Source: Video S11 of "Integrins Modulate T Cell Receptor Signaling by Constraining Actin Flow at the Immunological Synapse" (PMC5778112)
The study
The authors let T cells spread on artificial surfaces that mimic an antigen-presenting cell, and ask how binding of integrins to their ligands relates to actin movement and T cell receptor signalling at the contact site (the immunological synapse).

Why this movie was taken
It is one of a set comparing empty-vector control, talin-suppressed and vinculin-suppressed cells. Here a human Jurkat T lymphoma cell stably expresses GFP-actin (green, reports actin) and an shRNA against vinculin, a protein that can link integrins to actin. It spreads on glass coated with anti-CD3 antibody (OKT3, which triggers the T cell receptor) plus VCAM-1 (ligand of the integrin VLA-4), both immobilised. Single panel, spinning disk confocal; each frame combines three planes 0.25 µm apart near the glass. Imaging began at least 3-5 min after cells were added; frames every 1-2 s for about 4 min (exact interval for this file not given), played at 20x real time. No clock is printed. Scale bar 10 µm.

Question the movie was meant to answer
In a vinculin-suppressed cell on anti-CD3 plus VCAM-1, does actin at the contact face move, and if so where, in what direction and how fast?

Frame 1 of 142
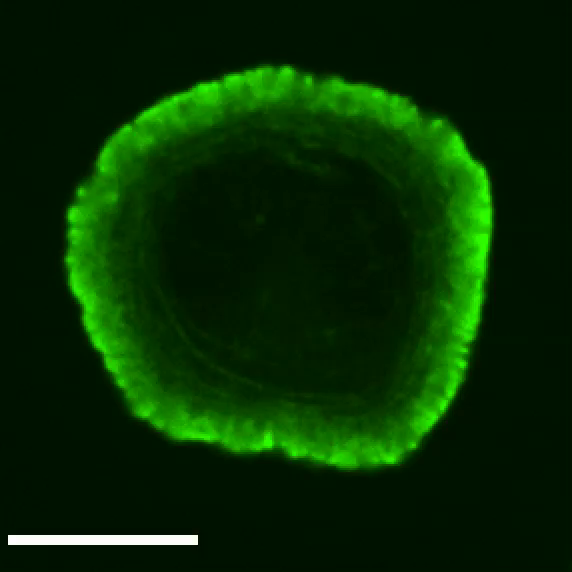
This Jurkat cell has already spread into a flat, synapse-like contact about 22 µm across, and its actin is sorted into the concentric zones typical of a T cell responding to immobilised anti-CD3. GFP-actin is densest in a continuous rim roughly 2-3 µm wide with a finely scalloped, radially streaked edge, as expected of a lamellipodium. In T cells, TCR signalling drives Arp2/3-dependent branching there, and filaments polymerising against the membrane are pushed back toward the centre as retrograde flow. Inside the rim lies a dimmer lamella-like zone where thin filaments curve parallel to the edge; these are probably the actomyosin arcs described in other Jurkat studies, whose contraction helps carry actin inward. The middle, about 13 µm wide, is nearly free of actin, as in a mature synapse.

VCAM-1 engages VLA-4, and talin and vinculin can couple such integrins to the moving network, which loads the bond and may brake the flow. Suppressing vinculin tests whether that coupling matters here. The zones evidently form with vinculin suppressed, although residual protein may remain. A single frame cannot give motion: whether actin flows inward, and how fast in the rim versus the arcs, must come from later frames.

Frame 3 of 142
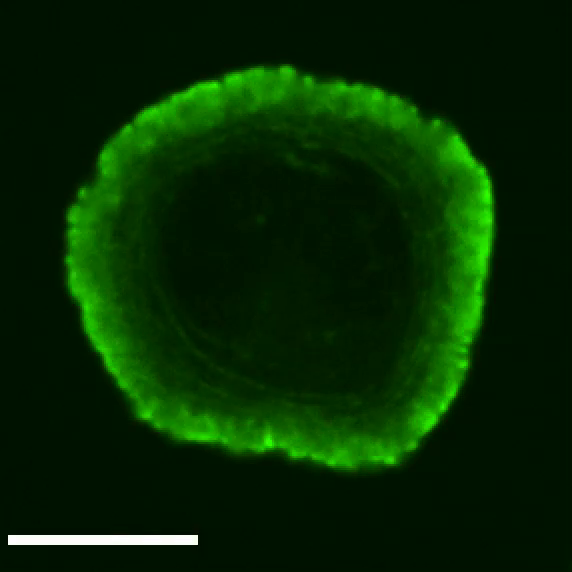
The cell holds its spread area almost exactly while the actin within its rim already shifts inward. Over these two intervals, about 2-4 s, the outline stays in place to within roughly 0.1 µm almost everywhere, yet the fine streaks and darker gaps of the rim move as a whole by about 0.05-0.1 µm toward the centre. A still edge over an inward-moving network is what a lamellipodium shows when polymerisation at the membrane is offset by retrograde flow. No single streak can be followed so soon, and two intervals are too few for a reliable speed.

The curved filaments of the inner zone and the short bundles bordering the actin-poor centre keep their positions to within a few hundredths of a µm, so they move less than the rim texture over this time. In other Jurkat studies, arcs move at a few hundredths of a µm per second, which here would give only about 0.1 µm. Their near stillness therefore does not argue against contraction, or show that flow is slowed.

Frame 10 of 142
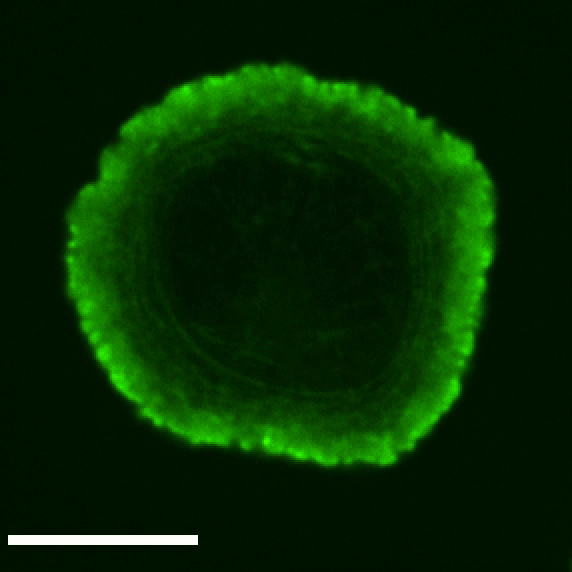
The cell keeps its contact area constant while its actin flows inward beneath a nearly still edge, so polymerisation at the membrane is replacing what moves away. Over these seven intervals, about 7-14 s, the edge shifts only locally, by a few tenths of a µm, filling in slightly at the upper left. The rim texture meanwhile moves toward the centre by about 0.3 µm, or roughly 0.02-0.04 µm/s, as expected of lamellipodial retrograde flow with vinculin suppressed. One dense actin focus at the lower edge stays at the margin while the network behind it flows, so it is probably renewed at the membrane rather than carried in.

The inner zone moves more slowly. The arcs slide inward by about 0.1 µm, near 0.01-0.02 µm/s, including two lower left arcs about 1 µm apart that have both been present from the start. Myosin II probably draws them in, although pushing from the rim could contribute. The short bundles at the upper border barely move, so flow fades toward the actin-poor centre.

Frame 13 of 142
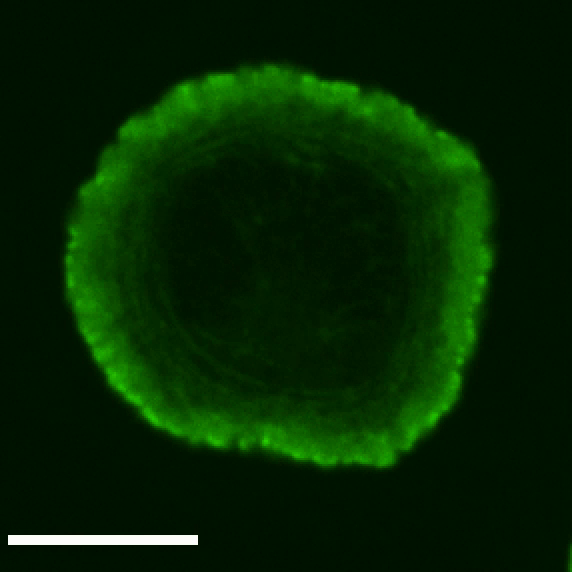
The lamellipodium begins to give way along the upper right flank while the rest of the contact holds its size. Over these three intervals, about 3-6 s, dense edge patches there fade and the border slips inward by about 0.2-0.3 µm, leaving a dim fringe outside it. The rim dims all round, and its softer texture suggests a slight focus change, but this flank loses nearly 40% of its signal against about a quarter elsewhere, and foci just below it stay sharp. Local loss of lamellipodial actin is therefore likely. A small gap at the upper left fills by about 0.2 µm, so protrusion exceeds removal there.

Inward flow continues beneath these edge changes. Rim texture moves by about 0.1 µm and the arcs by about half as much. The two lower left arcs keep their spacing as both step inward, which fits a contracting or pushed lamella rather than one bundle splitting. The short bundles at the upper border again hold their position.

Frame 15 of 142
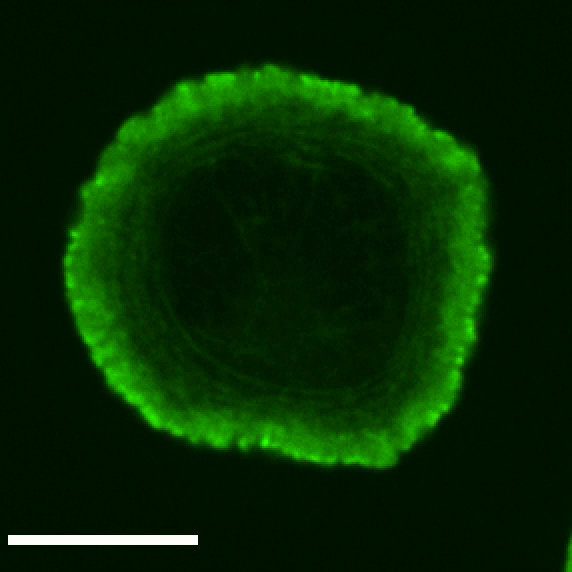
The upper right flank keeps losing lamellipodial actin while the rest of the rim holds its position to within about 0.1-0.2 µm. Over these two intervals, about 2-4 s, dense patches sharpen and brighten together around most of the rim. Such simultaneous recovery fits a return to better focus more than a burst of polymerisation. The upper right flank does not recover with it: it remains about a third dimmer than before it began to fade, and its border slips inward by another 0.2 µm, so filaments there are really being removed faster than they are replaced.

The network elsewhere keeps flowing inward, by about 0.06 µm in the rim and 0.03 µm in the arcs. The step is too small to see in a single arc: in the lower left lamella, the innermost one reads as a nearly continuous bundle in almost the same place, with fainter arcs outside it. A thin filament becomes visible crossing the actin-poor centre, so the centre is depleted rather than empty; it may have been there already, just out of focus.

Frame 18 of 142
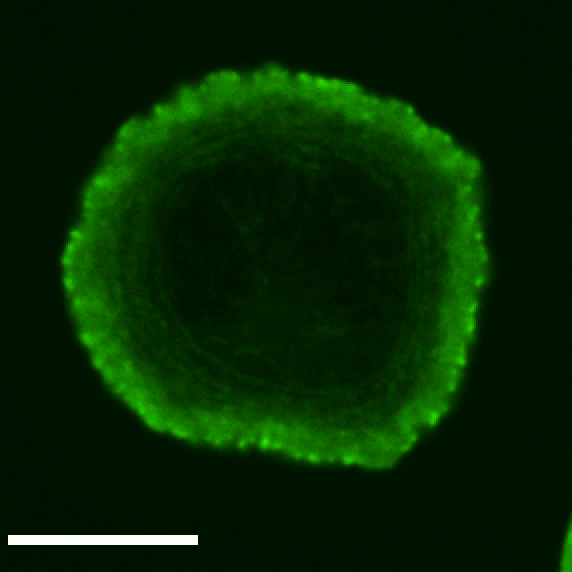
The lamellipodium gives further ground at the upper right while most of its edge holds. Over these three intervals, about 3-6 s, the border below the upper right corner moves inward by roughly 0.3-0.4 µm, bringing its retreat since the fading began to about 0.7 µm, and a row of small dense foci forms along the new margin. Another stretch at the upper left dips by about 0.4 µm. Rearward transport or disassembly therefore exceeds polymerisation in these segments.

Retrograde flow goes on at an unchanged pace: rim texture moves inward by about 0.1 µm and the arcs by 0.05 µm. Several dense foci along the lower right edge have stayed at the margin since about frame 10, while the network behind them has moved about 0.25 µm. They are therefore probably assembly sites renewed at the membrane while older actin leaves.

Fine parallel arcs remain along the right flank, and the innermost lower left arc fades. The faint filament crossing the centre persists, supporting a depleted rather than empty zone.

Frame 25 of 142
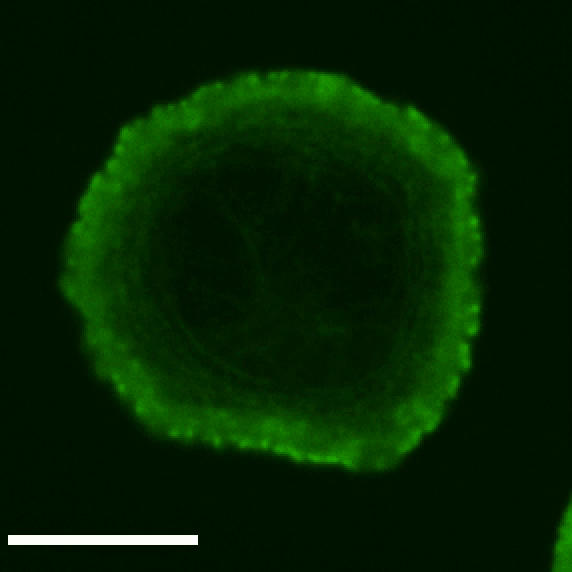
The lamellipodium remodels its edge in short, independent segments while its actin keeps moving inward. Over these seven intervals, about 7-14 s, a notch deepens by about 0.4 µm below the leftmost tip while the tip stays out. The upper left part of the top margin retreats by 0.4-0.6 µm, and the right flank withdraws by up to 0.7 µm as the pointed upper right corner becomes rounded. Removal of actin or its rearward transport outpaces polymerisation in these places.

A small dense spot in the lower left rim, more than 1 µm behind the edge, travels inward by about 0.35-0.4 µm, or roughly 0.03-0.05 µm/s, so retrograde flow can be followed in a single structure. Rim texture as a whole moves 0.26 µm and the arcs 0.12 µm.

The dense focus at the lower edge stays at the margin; it weakens only along with the whole rim, so it is a lasting assembly site. The abrupt late dimming of the whole cell is probably focus or illumination. A curved filament crossing the centre becomes easier to see.

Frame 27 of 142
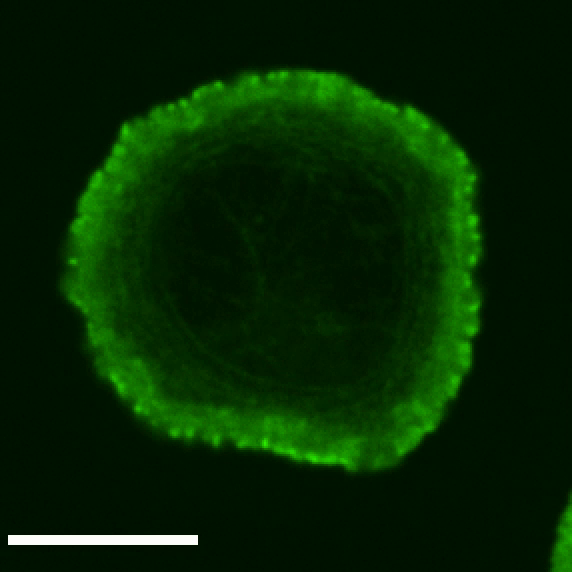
The cell holds its contact area, and its actin flows on beneath a nearly still edge over these two intervals, about 2-4 s. The edge stays within about 0.1-0.2 µm, and the notch below the leftmost tip barely changes, so the local retreat has paused for now. GFP-actin brightens in steps around the whole rim, and edge foci and inner arcs sharpen with it. This supports focus or illumination, rather than actin loss, as the cause of the preceding dimming.

The sharper rim shows dense foci about 1 µm apart along the right margin, probably separate patches of polymerisation or small filament bundles. The lower right corner keeps less actin than its flanks, which suggests that assembly is weaker there.

Rim texture moves inward by about 0.07 µm and the arcs by about 0.04 µm, and the dense spot in the lower left rim advances nearly 0.2 µm toward the centre. With vinculin suppressed, the arcs thus travel at roughly 0.01-0.02 µm/s, while the filament crossing the centre holds its position, outside the flowing zones.

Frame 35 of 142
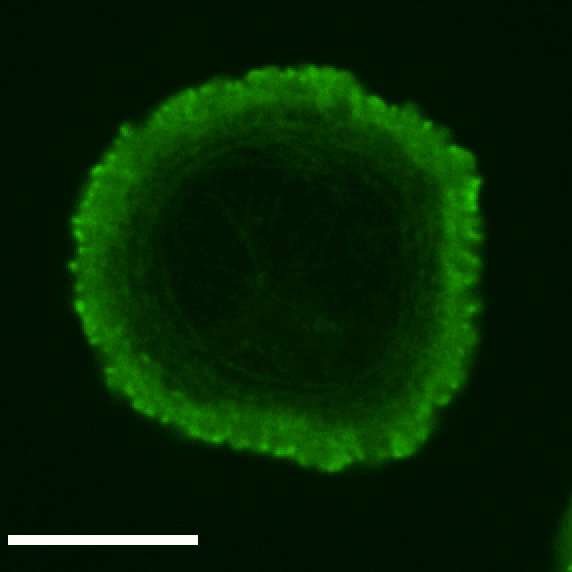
The lamellipodium loses ground at the lower left and left while its actin is carried inward at a steady rate. Over these eight intervals, about 8-16 s, the leftmost tip recedes by 0.4-0.6 µm and the notch below it refills by only about 0.2 µm, so the edge evens out mainly by retraction. The lower left margin withdraws by up to 0.6 µm. The upper right corner regains its point by about 0.3 µm, with dense actin along it. At the lower right, the actin-poor stretch sinks inward by about 0.3 µm beside an advancing dense patch, supporting weaker assembly there.

The dense spot in the lower left now reaches the inner border of the rim. It moves about 0.45 µm inward, fast at first and then at less than half that pace, and brightens as it slows. Material leaving the lamellipodium probably meets the slower lamella there and piles up. Rim texture overall moves about 0.33 µm and the arcs 0.15 µm, so with vinculin suppressed actin flows inward about twice as fast in the rim as in the arcs.

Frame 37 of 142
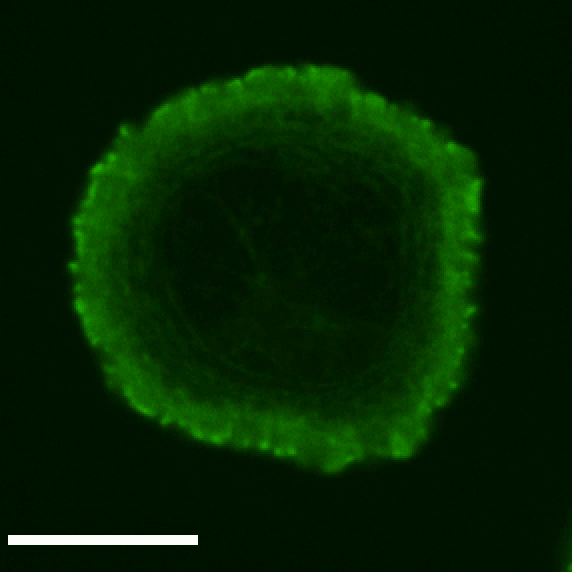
The contact keeps its size, and the lamellipodium changes mainly along the lower right. Over these two intervals, about 2-4 s, the edge of that flank slips inward by roughly 0.3 µm, so filament removal or rearward transport outpaces polymerisation there. Elsewhere the border mostly stays within about 0.1-0.2 µm. The actin-poor stretch at the lower right corner persists between its two dense patches, so weak assembly there is a lasting local state.

The dense spot that reached the inner border of the lower left rim fades and now creeps inward by only about 0.05 µm, which fits material slowing as it joins the lamella and being dispersed or disassembled there. Signal drops across the whole rim at the same time, so focus or illumination probably contributes, and the fading of the lower arc need not mean disassembly. The neighbouring cell at the field edge also withdraws from view.

Rim texture moves inward by about 0.07 µm and the arcs by 0.04 µm, so flow continues unchanged. The filament crossing the centre holds its position.

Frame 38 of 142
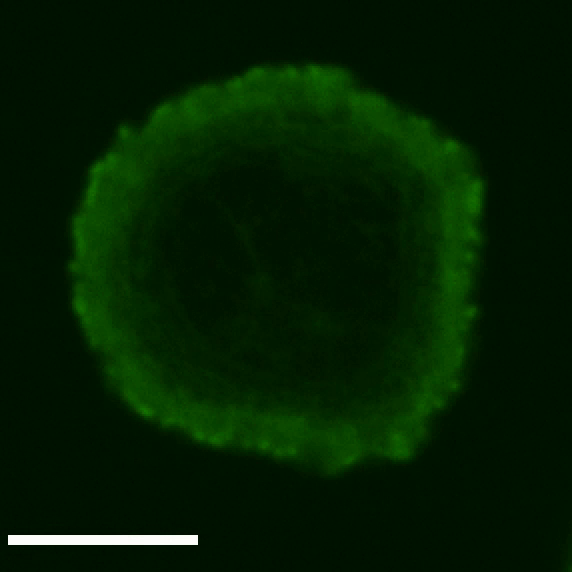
The cell shows no clear change in its actin organisation over this single interval, about 1-2 s. Its outline stays within about 0.2 µm, and the dense patches on either side of the actin-poor lower right corner remain in place.

GFP-actin dims and loses fine texture around the entire rim at once, and the arcs along the right and upper flanks become hard to see. Lamellipodial filaments in other cells usually turn over within seconds to tens of seconds, but not in step around a whole cell, so a focus or illumination change is more likely than disassembly. The filament crossing the centre persists in the same position. What texture remains is displaced inward by a few hundredths of a µm, as the flow seen so far would predict, but one blurred interval is weak evidence on its own.

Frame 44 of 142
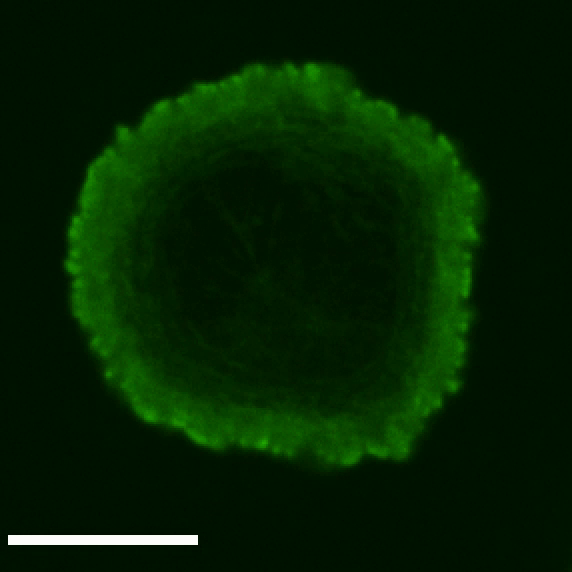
The cell keeps its actin zones and contact size over these six intervals, about 6-12 s, while the lamellipodium trades small gains and losses along its edge. The blunt projection beside the actin-poor lower right corner draws back by roughly 0.3-0.4 µm, so removal or rearward transport of filaments outpaces polymerisation there. The upper right corner loses its dense margin and retreats by about 0.6 µm, and a small step forms in the edge just below it, while the left margin pushes out by about 0.2-0.3 µm.

GFP-actin brightens, fades around the whole rim, then recovers with sharp edge foci and reappearing arcs. Recovery this fast and this synchronous supports a focus or illumination change over disassembly at frame 38. The filament crossing the centre persists, and a fainter side filament near it suggests a sparse central network.

Inward flow persists through the blur: rim texture moves about 0.2 µm and the arcs about 0.1 µm toward the centre, at the same pace as before for the arcs. The lamellipodium and lamella thus keep transporting actin whichever way the local edge moves.

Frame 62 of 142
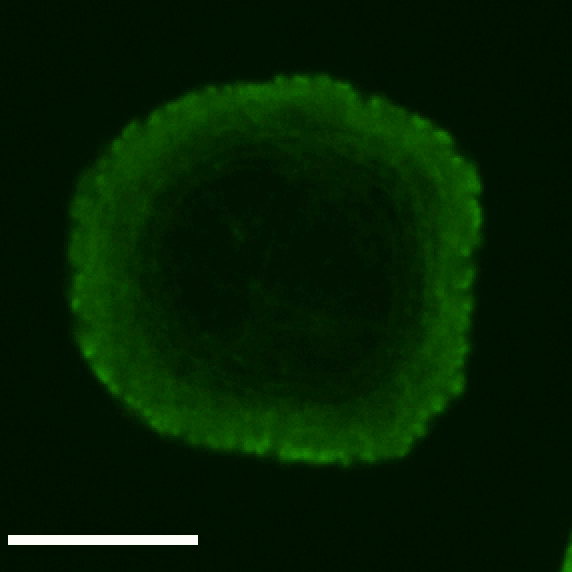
The lamellipodium reshapes its margin over about 18-36 s, withdrawing along the top and filling out the lower left flank, the bottom and the upper right shoulder, so local losses are offset elsewhere. The top edge holds at first, then retreats by 0.6-1 µm, mostly within 6-12 s in the first half. The rim narrows there because its inner border moves less, so polymerisation probably drops below filament removal or rearward transport. The lower left flank gains 0.4-0.6 µm, and the actin-poor lower right stretch refills, so weak assembly there was temporary after all.

The filament crossing the centre shortens to a stub while its remaining part stays nearly in place. This continues as the rim sharpens, favouring disassembly over focus loss, although tilting out of the imaged planes is possible.

Actin keeps flowing inward at about 0.02-0.04 µm/s in the rim and 0.01-0.02 µm/s in the arcs, which move in by about 0.3 µm. At the right flank, a bundle leaving the rim's inner border moves about 0.5 µm toward the arcs, as expected if lamellipodial filaments feed them.

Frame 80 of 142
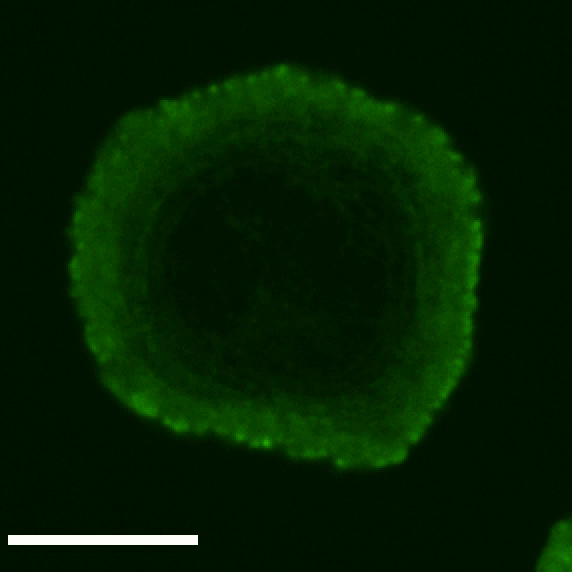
The lamellipodium redistributes its protrusion around the contact over about 18-36 s, regaining ground along the top, upper left and right while losing it at the lower left. The top margin pushes out by 0.5-0.7 µm into a blunt point, so polymerisation has resumed where the rim recently withdrew, and the upper left shoulder gains a similar amount. The upper right shoulder advances by about 0.4 µm, then partly withdraws. The hollow below it fills by about 0.4 µm and is lined by closely spaced actin foci, probably new assembly sites. The lower left flank and part of the bottom retreat by 0.4-0.8 µm, so the cell exchanges contact rather than spreading.

A bundle along the inner border of the right rim becomes more distinct and travels inward by nearly 0.5 µm even as the adjacent edge advances. Protrusion and retrograde flow therefore run in opposite directions in the same sector, as they must if polymerisation outpaces flow. The other arcs move in by about 0.3 µm, near 0.01-0.02 µm/s, and rim texture at about twice that speed, with no slowing since the start.

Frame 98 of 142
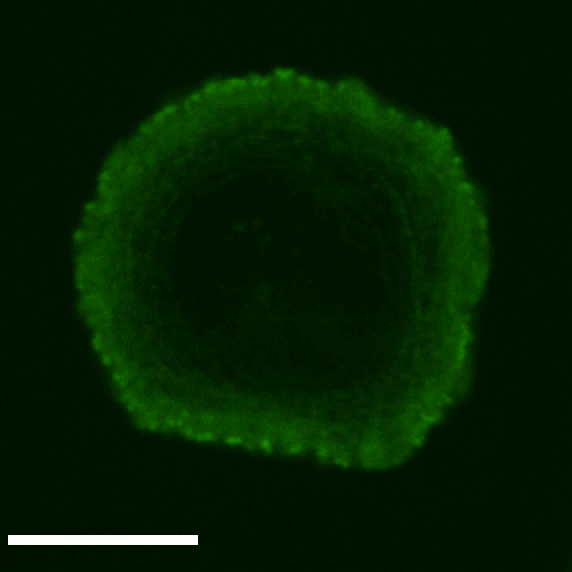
The lamellipodium advances on the right flank and withdraws at the upper left, so the contact shifts its margin without net spreading. Over these 18-36 s, the upper left shoulder retreats by 0.7-1 µm and part of the lower left flank by up to 0.5 µm, while the lower left corner and the right flank each gain about 0.5 µm. The centre's remaining actin stays put, ruling out simple drift.

On the right, the rim's inner border moves outward with the edge, and an actin-poor gap opens beside the inner bundle. Filaments probably disassemble in that gap before reaching the arcs. The bundle itself keeps moving the other way, about 0.3 µm toward the centre, or roughly 0.01-0.02 µm/s, the same as the arcs elsewhere. Rim texture flows inward about twice as fast, so advance of this edge reflects polymerisation exceeding flow, not a halt of flow.

Lower on the same flank, a dim fringe lies outside the dense border; this may be thin or lifted lamellipodium.

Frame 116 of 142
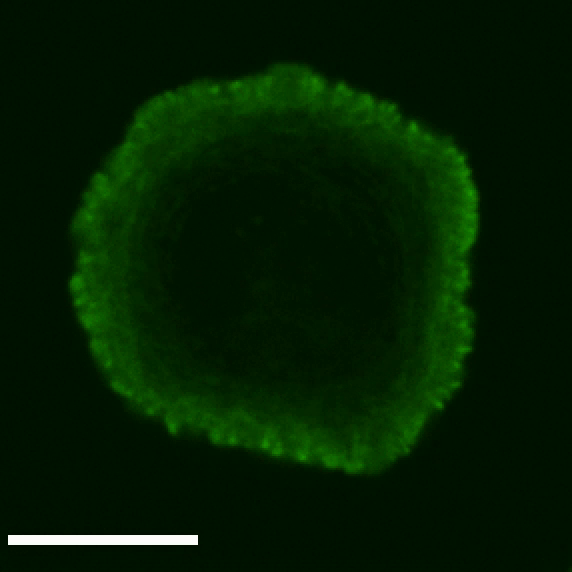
The lamellipodium speeds up its inward flow while again trading ground around the contact. Rim texture now moves about 0.05 µm per frame, near 0.03-0.05 µm/s, roughly a third faster than in the preceding interval, while the arcs keep to 0.01-0.02 µm/s. Over about 18-36 s the right flank gives up roughly 1 µm, mostly in the first two-thirds of the interval, reversing its recent advance. The lower left corner retreats by about 0.8 µm and part of the upper right shoulder by about 0.5 µm, while the upper left shoulder gains about 0.7 µm. Faster flow without matching polymerisation would favour retreat, but both directions occur.

The rim sharpens into closely spaced radial streaks, probably small bundles or ridges within the branched network, while the arcs and the right inner bundle fade. Opposite changes in two zones fit a focal shift, if the arcs lie higher than the rim; imaging a different level could also contribute to the change in speed. A faint line on the right flank reappears about 0.4 µm nearer the centre, where the bundle's earlier motion would have carried it.

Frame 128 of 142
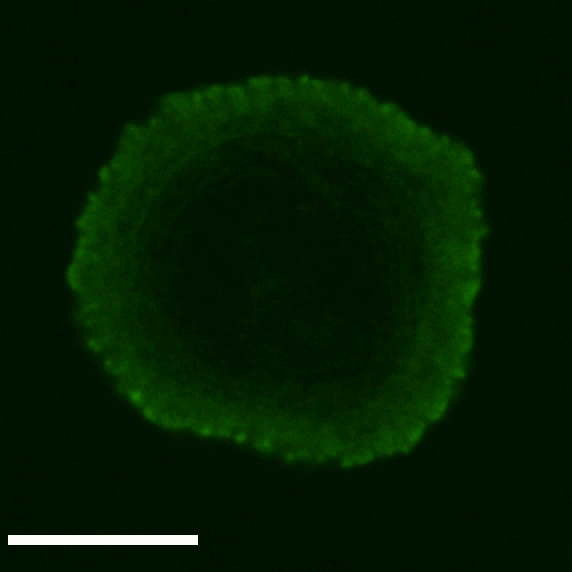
The lamellipodium moves its protrusion back to the right side while giving up its blunt points, and its actin keeps flowing inward at the faster pace. Over about 12-24 s the upper right shoulder and right flank advance by about 0.5-0.6 µm and the small right-flank notch fills, so polymerisation exceeds rearward flow where the edge had recently withdrawn. The top projection and the upper left shoulder each recede by about 0.7 µm, and the bottom right point draws back similarly as the flank above it fills, which rounds that corner. Vinculin suppression has therefore not abolished local recovery of protrusion in this cell.

Rim texture moves at about 0.03-0.055 µm/s and the arcs at 0.01-0.02 µm/s, so the rim now outpaces the arcs about threefold. At the end the rim dims and loses texture around the whole cell within a few seconds, while faint concentric arcs stand out at the upper inner border. These opposite changes support a focal shift, with the arcs probably lying slightly higher than the rim, over rapid loss of lamellipodial actin.

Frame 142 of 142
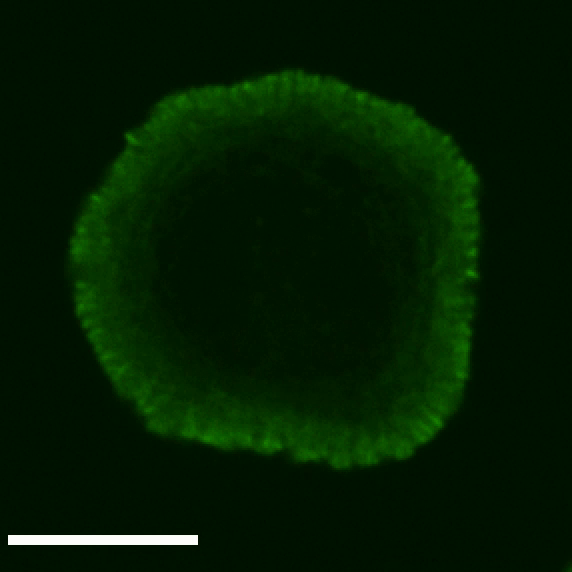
The lamellipodium ends the movie still exchanging ground around a contact of nearly constant size, with its actin still flowing inward. Over these 14-28 s the lower right corner and part of the lower left margin fill by about 0.4-0.5 µm, so polymerisation outpaces rearward flow there. The upper right flank slips back by 0.3-0.5 µm, and the upper left margin retreats by a similar amount, leaving a small tooth that perhaps marks a filament bundle or stronger adhesion.

From about halfway, the rim regains closely spaced radial streaks while the upper arcs fade. This reversal of the change at frame 128 supports a focal shift. Rim texture moves inward at about 0.025-0.05 µm/s and the arcs at 0.01-0.02 µm/s.

With vinculin suppressed, this cell therefore keeps its actin zones, a dynamic edge and continuous centripetal flow from the rim into the arcs, suggesting that full vinculin levels are not essential for any of these. In other work, VCAM-1 slows flow in control Jurkat cells and suppressing vinculin relieves that slowing [PMC6156151]; one cell cannot show whether its flow is faster than control.

